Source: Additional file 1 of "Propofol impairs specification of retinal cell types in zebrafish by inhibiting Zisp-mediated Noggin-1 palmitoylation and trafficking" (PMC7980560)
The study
The authors keep zebrafish embryos in water containing the anaesthetic propofol, or the solvent DMSO (0.014%) as control, from 10 to 48 h after fertilization. They then study eye growth, retinal cell types, the molecules involved and visual behaviour.

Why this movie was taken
It is the control half of a test of retinal function, in which the first response of larvae to live prey (paramecia) is filmed and eye position is considered; a separate file shows propofol-treated larvae. One control larva, 6 days after fertilization, is seen in a single panel of what looks like ordinary transmitted light, with no fluorescent marker. The paper does not describe the lines and round marks in the background. No clock is printed and the frame interval is not stated. The box at lower right reads "100 pixels" in Chinese; no physical scale is given.

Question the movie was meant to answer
How do the eyes and body of an untreated larva behave in the presence of paramecia, and does eye position change over time?

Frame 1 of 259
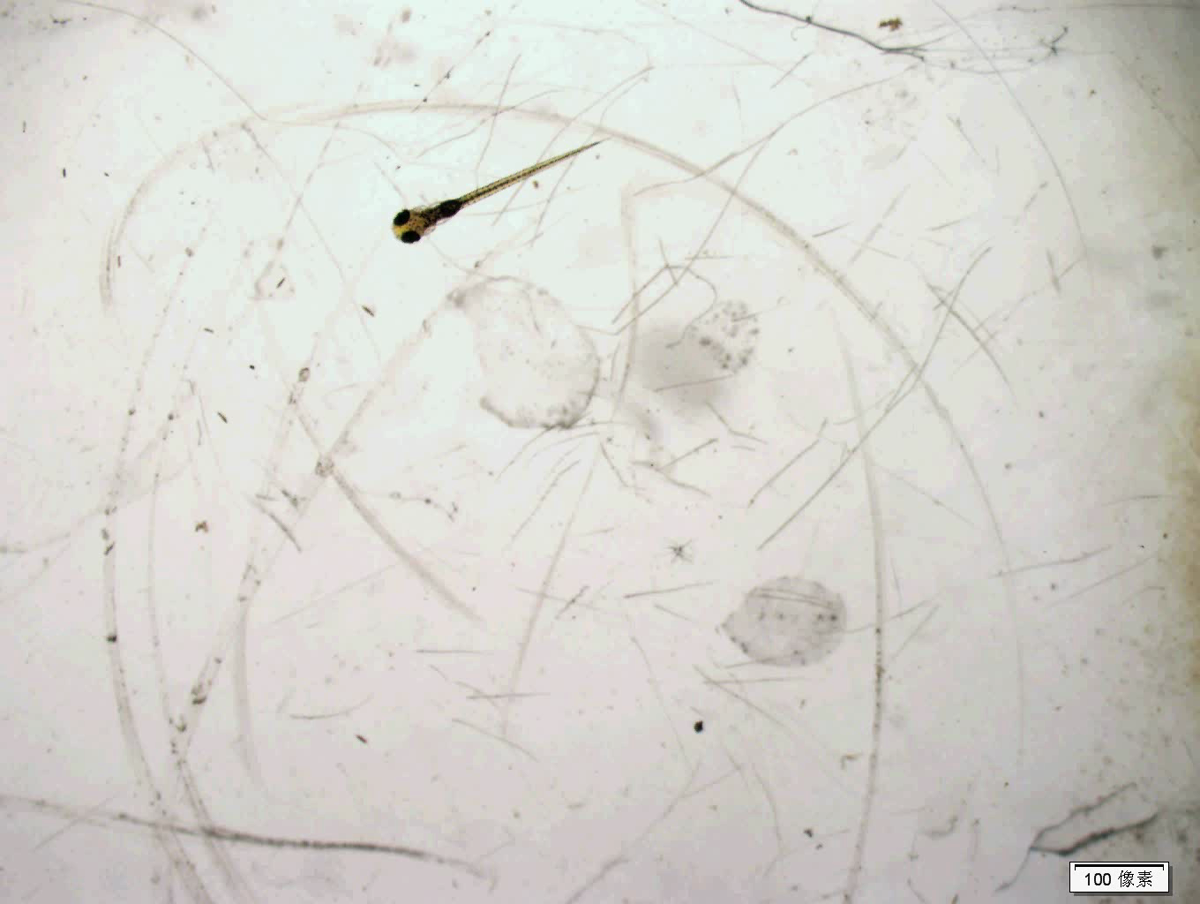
The system is a 6-day zebrafish larva that can hunt by sight, together with what is probably its live prey. Melanin in the retinal pigment epithelium makes the two eyes dark on either side of the head. The dark patch behind the head probably reflects pigment over the swim bladder, and a thin muscular tail follows.

In other work on larvae of this age, cones detect small moving targets and retinal ganglion cells carry the signal to the pretectum and optic tectum. Hindbrain and spinal circuits then drive tail bends in short bouts. At the start of a hunt both eyes rotate toward the nose, enlarging the binocular field ahead, and the larva makes small orienting turns before it strikes. Eye convergence therefore reports that the retina and its downstream circuits have registered prey, and this untreated larva sets the baseline for propofol.

Here the larva holds its trunk and tail straight, with no swimming bend, so it is resting or between bouts. Its eyes sit symmetrically, each long axis tilted only about 18° toward the nose, giving a summed angle near 35° that serves as its starting point. The small dark rods scattered through the water, several in the close-up, are plausible paramecia: each is about one-twentieth of the larva's length. Only independent movement would separate them from debris, and none lies directly at the mouth.

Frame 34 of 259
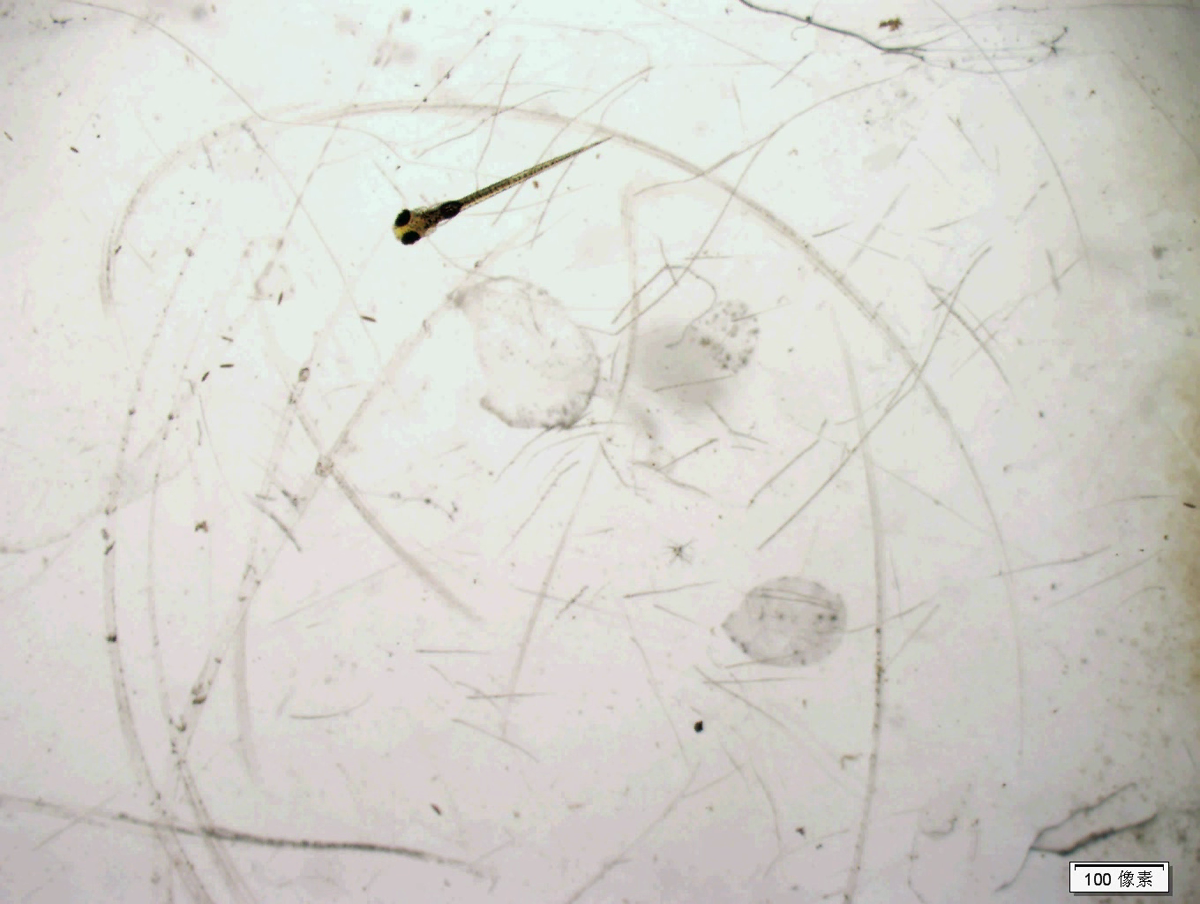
The larva stays quiescent in body while its prey moves around it, then shifts its gaze at the very end. It keeps its place and heading with the tail straight, so its spinal circuits drive no swim bout. Its eyes hold still and symmetrical until the last frame, when both rotate the same way, toward the side of the nearest paramecium: the eye on that side swings outward by about 13° and the other inward by about 9°. This is a conjugate eye movement, not convergence, so nothing yet shows that the visual system has committed to a hunt.

The rods now pass the test of independent movement. They turn and shift in different directions, which a shared water current would not produce, so they are most likely living paramecia. The one nearest the head, less than half a body length away, swings through many orientations, at one point looking almost end-on, yet hardly travels. This is probably ciliary swimming in tight turns.

The gaze shift could be drawn by that prey, but resting larvae also make conjugate saccades, probably to scan their surroundings (PMC7618497). Targets are available, and stillness of the body does not show that the larva cannot see them.

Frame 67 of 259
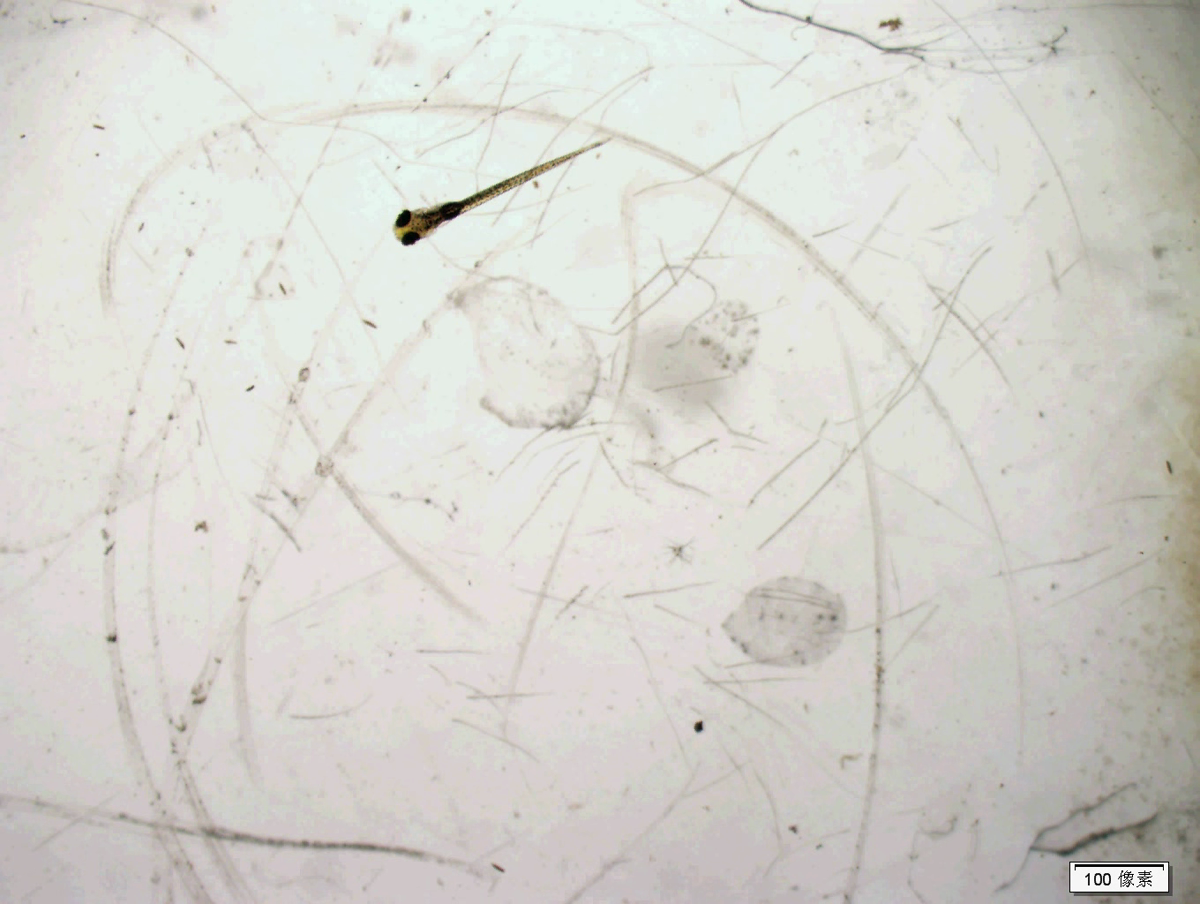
The larva completes its gaze shift and then rests with its eyes held to one side while prey moves within plausible view. Within the first few frames the eye on the side of the nearest paramecium ends about 20° further outward than at the start of the movie and the opposite eye about 12° further inward, and both keep that position to the end of the interval. The summed eye angle stays low, at roughly 30°, so this is a sustained sideways gaze and not hunting convergence. Head, trunk and tail keep the same position and heading, with no swim bout, orienting turn or strike. The hunting programme has therefore not visibly engaged, although sub-threshold activity in retina and tectum cannot be excluded.

The nearest paramecium stays ahead of the larva and off to the side its gaze has moved toward, less than half a body length from its head. It reorients repeatedly while making almost no net progress. Two others farther off separate in opposite directions, which supports self-propulsion rather than drift. The cilia are not resolved, so the cause of the pivoting is unknown.

In other work, resting larvae make conjugate saccades in which the outward-moving eye moves farther, probably to survey the scene (PMC7618497). This one has that form, so it may be spontaneous scanning, and inspection of the pivoting prey is only a guess.

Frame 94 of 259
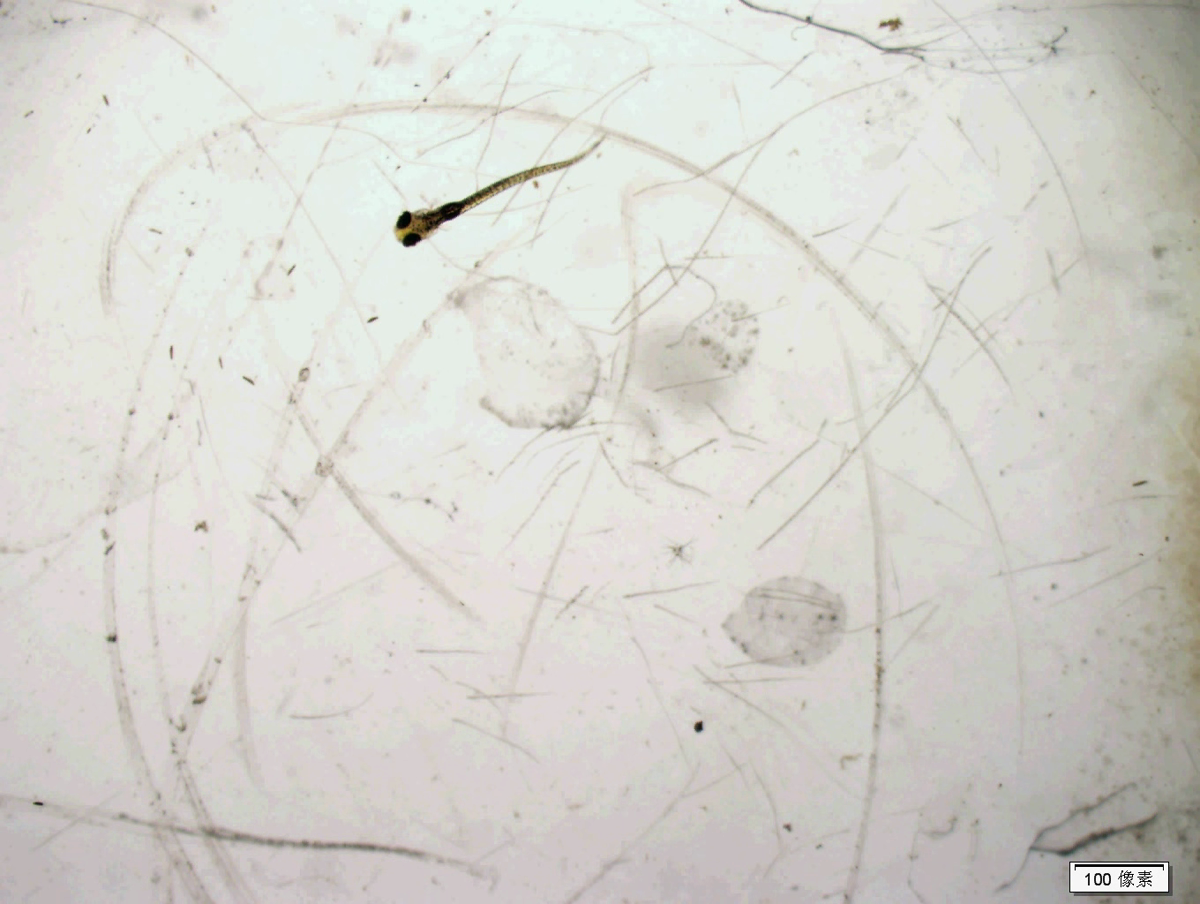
The larva's spinal swim circuits have now come on: after resting with a straight tail for nearly the whole interval, it bends the tail just at the end. The trunk just behind the head stays straight while the rear half of the tail forms a shallow S, its tip curling away from the side where the nearest paramecium lies. Opposite curves along one tail fit a wave of muscle contraction passing toward the tip, with left and right motor neurons active at different levels. The head has not yet shifted or turned appreciably, so this is probably the start of a bout or a weak, tail-tip-biased movement.

The nearest paramecium is still pivoting in place, with no obvious approach just beforehand, so a visual trigger is possible but unproven; a spontaneous bout explains the bend equally well. The eyes keep their sideways gaze toward the prey side as the tail bends, and their summed angle rises only from about 30° to 34°. Convergence, the better sign of hunting, has therefore not occurred yet. The larva's earlier stillness was not motor incapacity.

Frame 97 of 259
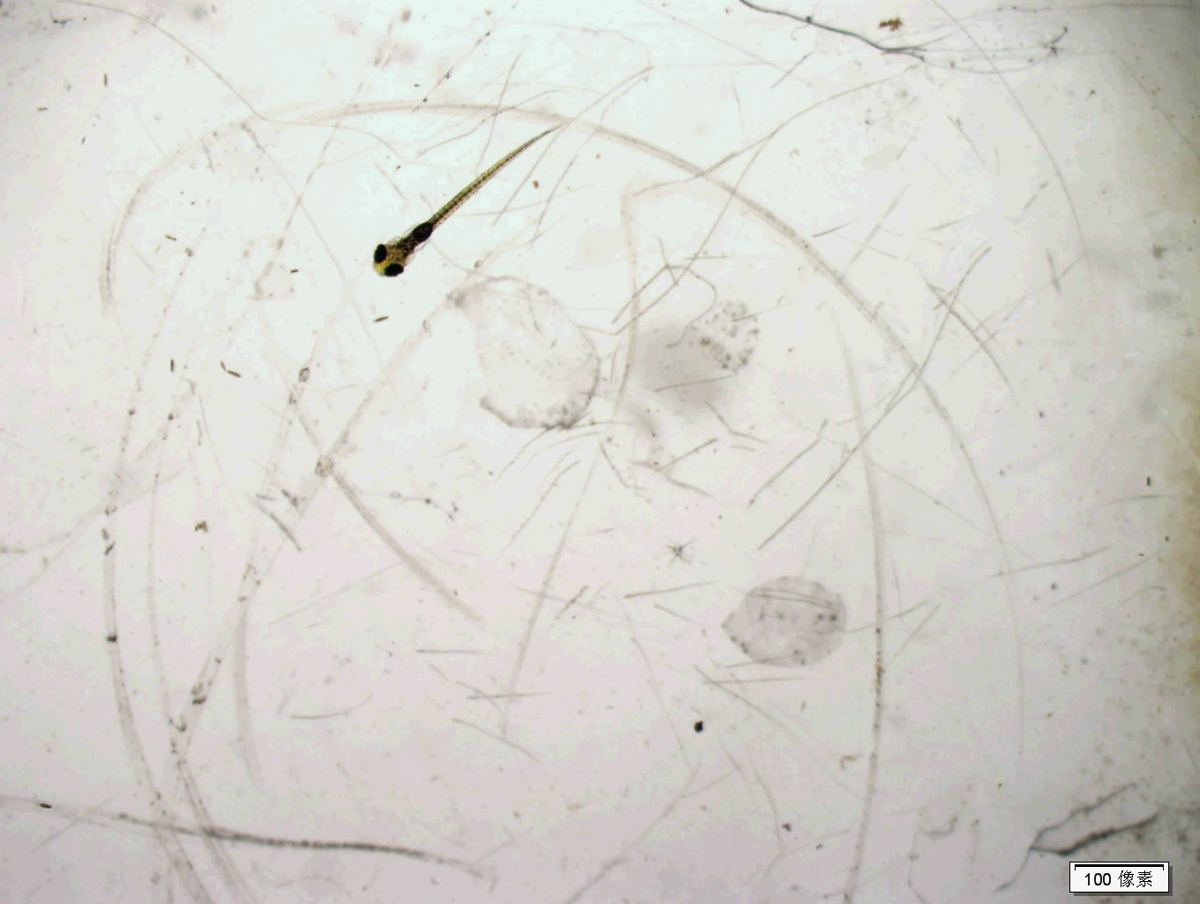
The larva commits to a hunt: its eyes converge as the tail bend grows into a complete swim bout, a turn combined with a short glide forward. In the first new image of the interval the summed eye angle jumps from about 34° to 60°. Nearly all of this is the prey-side eye, which had been turned outward, swinging some 20° toward the nose. In other work, larvae begin hunting with a convergent saccade, usually paired with a tail movement (PMC6783268), so retina and downstream circuits have very probably registered prey.

The tail tip swings from one side across to the side where the nearest paramecium lies, then the tail straightens. Such alternation fits left and right motor neurons taking turns, with stronger drive on the prey side. The head rotates roughly 15–20° that way and advances about a sixth of a body length, so the earlier S-bend was the start of locomotion, not just a twitch.

The turn cuts the distance to that paramecium by about two-fifths while it barely moves, leaving it ahead and to one side, with no strike. Eye and body together favour a prey-orienting turn. The nearest paramecium is the likely target, although attention to those farther off, now more nearly ahead, remains possible.

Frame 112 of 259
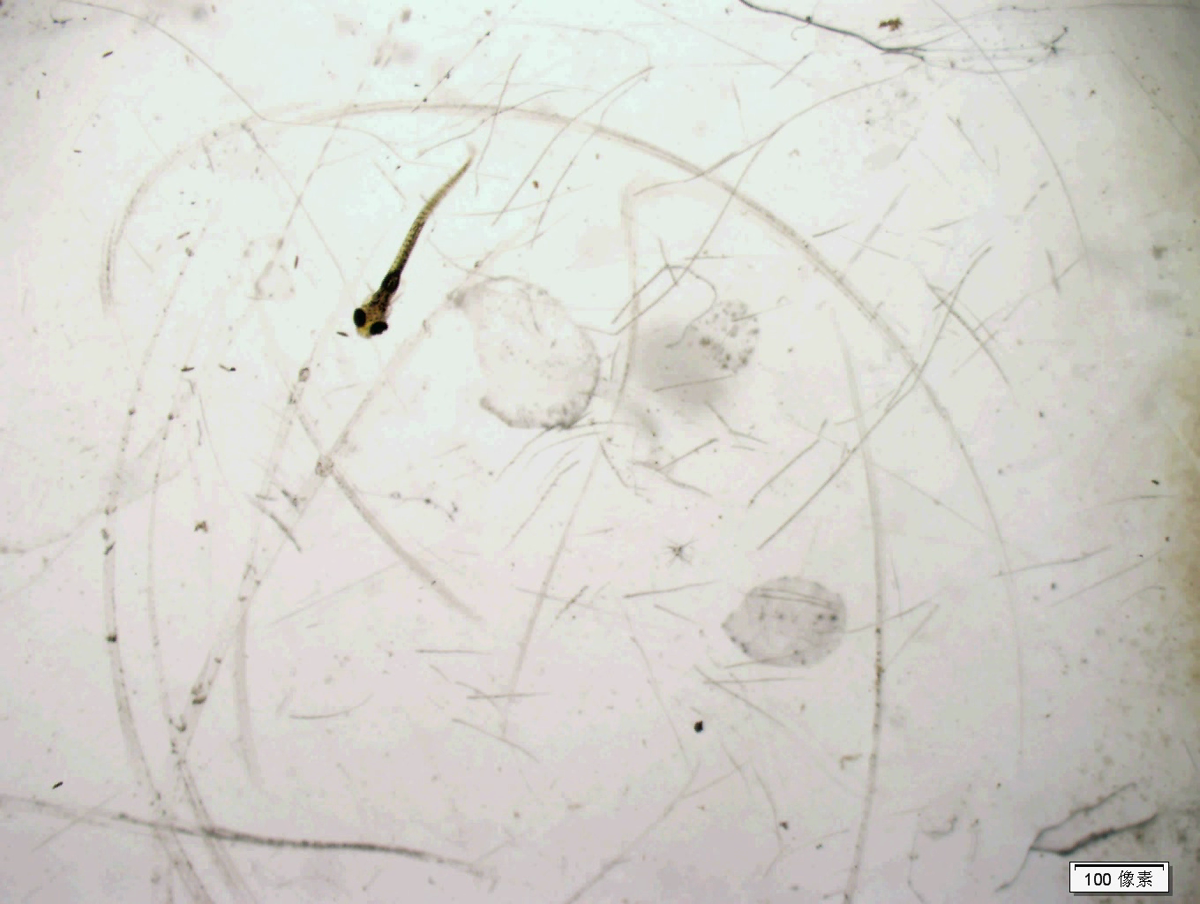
The larva is hunting: after a brief pause with its eyes still converged, it starts a second bout toward the nearest paramecium and converges them further. Its far tail hooks toward the prey side while the front trunk stays fairly straight. The head turns about 20° further that way, which brings the prey almost straight ahead, and then advances, covering just over a quarter of a body length in all. This resembles the J-turns described in other larvae, where hindbrain commands recruit tail-tip muscles mainly on one side for fine steering. The blurred tip, now curving back, suggests the stroke is continuing.

The summed eye angle holds at about 57° through the pause and steps up to roughly 66–70° with the turn. The two eyes now tilt inward almost equally, which fits the target passing from one side into the binocular field ahead.

The paramecium drifts slowly at first, then shifts faster as the larva arrives, ending beside the snout on the side opposite where it began. Its own swimming or water pushed ahead by the larva could explain this. It remains visible outside the mouth, so there is no capture yet.

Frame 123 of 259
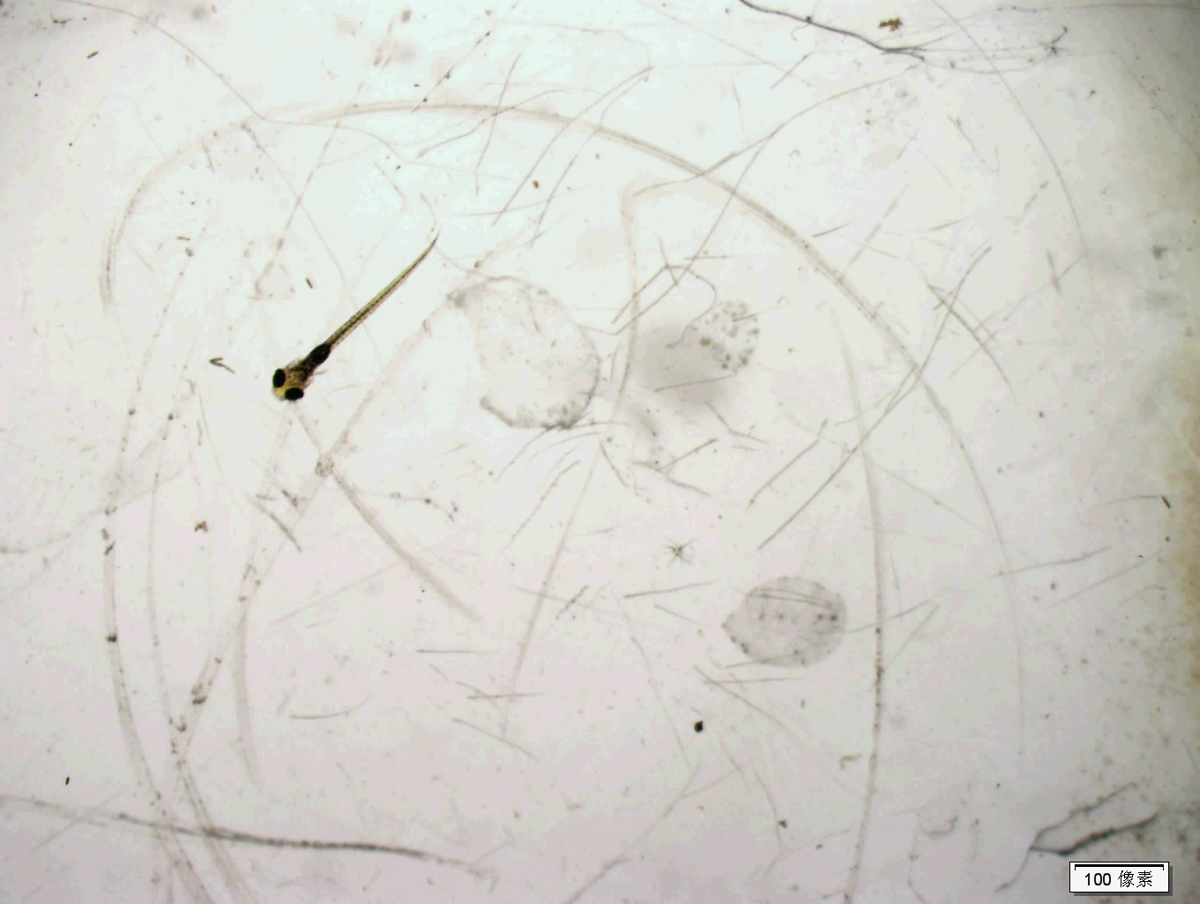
The larva finishes its approach and probably strikes. It briefly holds still with its tail tip hooked toward the paramecium, then turns roughly 20° that way, bringing its mouth almost into line with the prey. Alternating tail bends follow as the snout closes until the paramecium overlaps it. The larva then lunges just over a quarter of a body length, its fastest advance in this interval, and ends with its tail straight.

The eyes converge to their highest value of the hunt so far, about 75°, just as the snout reaches the prey, and remain near 69° after the lunge. This tight convergence fits binocular aiming at a very close target, although touch may contribute at contact.

The target is no longer visible after the lunge, while the neighbouring paramecia can still be accounted for. Its disappearance does not show ingestion, because the larva's dark trunk now covers the place where the paramecium was last seen, so it may simply lie hidden beneath or above the body. In other work, larvae combine such a swim with mouth opening and suction; the jaws are not resolved here, and the outcome of the strike is undecided.

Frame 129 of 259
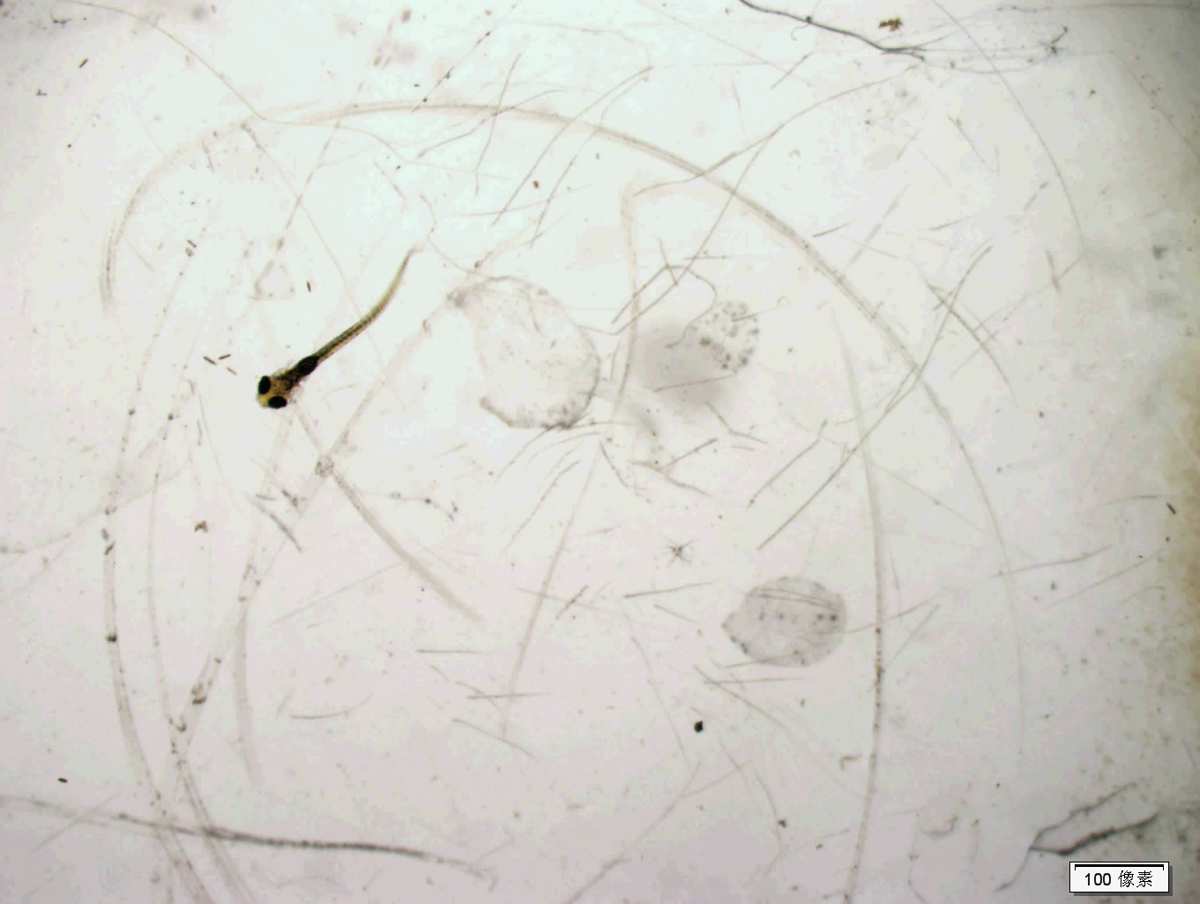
The larva stays in its hunting eye posture after the strike and begins a new tail movement. It coasts about one-twentieth of a body length with its tail straight, then abruptly hooks the rear half of the tail toward the side where a loose cluster of paramecia lies. The head turns slightly that way, roughly 5–10°, while the larva hardly advances. The hook persists to the end of the interval with no visible counter-stroke, so motor neurons on that side probably keep driving the tail muscles, as in the earlier J-turn-like steering.

The cluster lies about a quarter of a body length away and off to one side. Its paramecia, first bunched in a V, separate slightly into three distinct rods, offering moving targets. The small correction leaves them outside the larva's direct line.

The summed eye angle stays at about 67–72°, essentially as at the strike, so the eyes have clearly not returned to rest. This could mean steering toward new prey, but convergence may simply be outlasting the strike, and the bend could be a routine turn. The earlier target is still not visible, and no new strike occurs.

